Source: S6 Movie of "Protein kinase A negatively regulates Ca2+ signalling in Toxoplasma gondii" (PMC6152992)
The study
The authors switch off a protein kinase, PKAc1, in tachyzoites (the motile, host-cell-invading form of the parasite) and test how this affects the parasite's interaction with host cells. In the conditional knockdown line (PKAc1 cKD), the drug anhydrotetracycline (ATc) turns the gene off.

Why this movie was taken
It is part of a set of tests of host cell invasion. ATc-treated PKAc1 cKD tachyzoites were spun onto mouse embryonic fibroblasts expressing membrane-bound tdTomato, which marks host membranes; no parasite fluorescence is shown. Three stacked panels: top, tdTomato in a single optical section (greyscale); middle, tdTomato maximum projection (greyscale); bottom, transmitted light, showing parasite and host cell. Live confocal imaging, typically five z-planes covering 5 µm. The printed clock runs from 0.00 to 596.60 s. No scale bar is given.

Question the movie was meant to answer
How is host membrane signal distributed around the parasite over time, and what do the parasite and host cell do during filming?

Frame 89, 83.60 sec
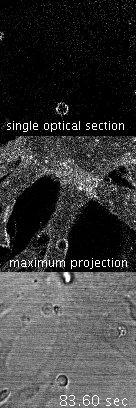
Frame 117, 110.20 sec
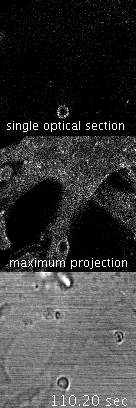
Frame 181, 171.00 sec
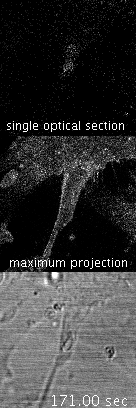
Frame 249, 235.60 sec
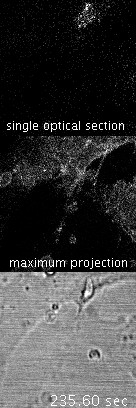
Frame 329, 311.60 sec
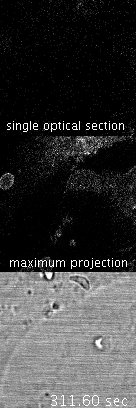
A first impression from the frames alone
The parasite projects sideways out of the process with little host membrane on it. Seen: by 182-190 s the oval parasite lies outside the tdTomato outline, held at one end beside a bright tdTomato spot. It swings outward within about 2 s and is drawn back by about 205 s. Earlier a complete ring surrounded it. Inference: it breaks through its vacuole and the host membrane minutes after entry, a premature partial egress. The point of attachment could be an exit pore or a strand of torn vacuole. Passive extrusion by host tension is also possible.

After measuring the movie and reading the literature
Mutant parasite leaves host minutes after entry, tethered
In one filmed cell, a Toxoplasma parasite depleted of a key kinase enters, sits in a ring of host membrane for about two minutes, then sticks out of the shrinking cell arm while one end stays beside a bright patch of host membrane; the source paper already labels this moment "Extracellular".

This rests on one parasite in one movie. The tests that would settle the cause, a vacuole marker, a deeper stack and a motor block after entry, do not exist for it.

Seen: from 32 to about 156 s the kinase-depleted tachyzoite sits in a complete ring of host tdTomato, which dims about twofold as the host does. At 165-175 s parasite and collapsing arm move up together. The body lies over the arm at 178.6 s, bulges past it at 180.5 s and is outside at 182.4 s. Its axis turns about 75 degrees between 190.0 and 191.9 s (hand-marked); it is back over the arm by 203-205 s.

Host signal is concentrated at the held end. Along the sideways body the single section falls from 73 at the tip to 21 at one fifth, 8-11 at mid-body, and background beyond four fifths. So the first reader's "little host membrane" is right, but "none" would be wrong: one mid-body edge is above background in both panels. The panels are also inconsistent in brightness, the lower arm is itself dark in the single section, and the control body is visible only in the projection. A thin remaining sheet is therefore possible.

The best explanation is premature egress with one end still held (about 0.82 that it exits). Which end is held cannot be told. Active exit is only somewhat likelier than passive extrusion (0.50 against 0.32), because exit follows arm retraction within seconds, and the "drawing back" coincides with arm and bright spot retreating together. Part of the spot's brightening may be a change of depth, since the projection rises less and then falls.

Other movies help modestly. Of three other depleted, PLP-1-competent movies, one shows clear exit (S5); S4 and S9 do not. Stills of undepleted S3 and PLP-1-null S11 show no host collapse. No other movie labels host membrane, so the tether has no replicate.

The finding is not new. S3E Fig, made from this movie, labels 167 s "Host cell Collapse" and 178 s "Extracellular", and the text considers poor vacuole sealing before concluding early, PLP-1-dependent egress. I read Fig 4 only through its legend and text. The nearest other opened paper, PMC5101828, shows labelled host membrane holding and swinging tachyzoites, but during failed entry. What is left is the one-ended hold during exit: seen once, cause untested.

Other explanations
1. Passive extrusion or elastic recoil as the damaged arm collapses: about 0.32. For: exit comes within seconds of the rapid retraction at 165 s, and parasite, spot and arm retreat together. Against: the one-interval swing and the reported renewed motility favour, but do not prove, parasite movement. Not excluded.
2. The body bulges inside a thin stretched host or vacuole membrane: about 0.13. For: mid-body signal above background on one edge, clipped display, inconsistent panels, depth changes. Against: signal at background over the distal 20-30%, and a small tdTomato body is detected in the projection.
3. Depth artefact: about 0.03. Against: sharp transmitted-light outline beyond the arm for about 18 s.
4. A different parasite attached from outside: about 0.02. Against: the ringed parasite is followed frame to frame from 163 to 182 s.

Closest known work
PMC6152992 (source; passages and S3E Fig opened): same movie, same exit, same conclusion. Left over: the one-ended hold and the swing.
PMC5101828 (passages opened): labelled host membrane traps the apex of myosin-A-null tachyzoites and a membrane tunnel rotates the parasite, then retracts. Same: held at one end and swung. Differs: failed entry, other mutant.
PMC7522308 (passages opened): review of PLP-1 in vacuole and host exit; no such imaging seen.
PMC4711953 (passages opened): MyoH is needed for entry and exit; no tether after exit in the passages read.
PMC4223073 (abstract only): acidification activates motility and egress.
Jia and colleagues, early egress after PKA inhibition: known only through the source's citation.
What remains as new is one unreplicated detail: the hold at one end during exit.

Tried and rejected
- Large single-section ring at 176-200 s as an emptied vacuole: rejected; it lies in the raised root of the arm and is larger than the parasite.
- Splice or repeated frames: rejected.
- Maximum projection alone as proof of membrane absence: rejected, since it is dimmer than the single section at bright pixels.
- Small tdTomato body as a control for both panels: rejected; it is visible only in the projection.
- Following this parasite to the later re-invasion: not possible. It reaches the top edge at about 240-255 s and other parasites are there, so this movie alone does not establish the identity implied by the figure's re-invasion panels.

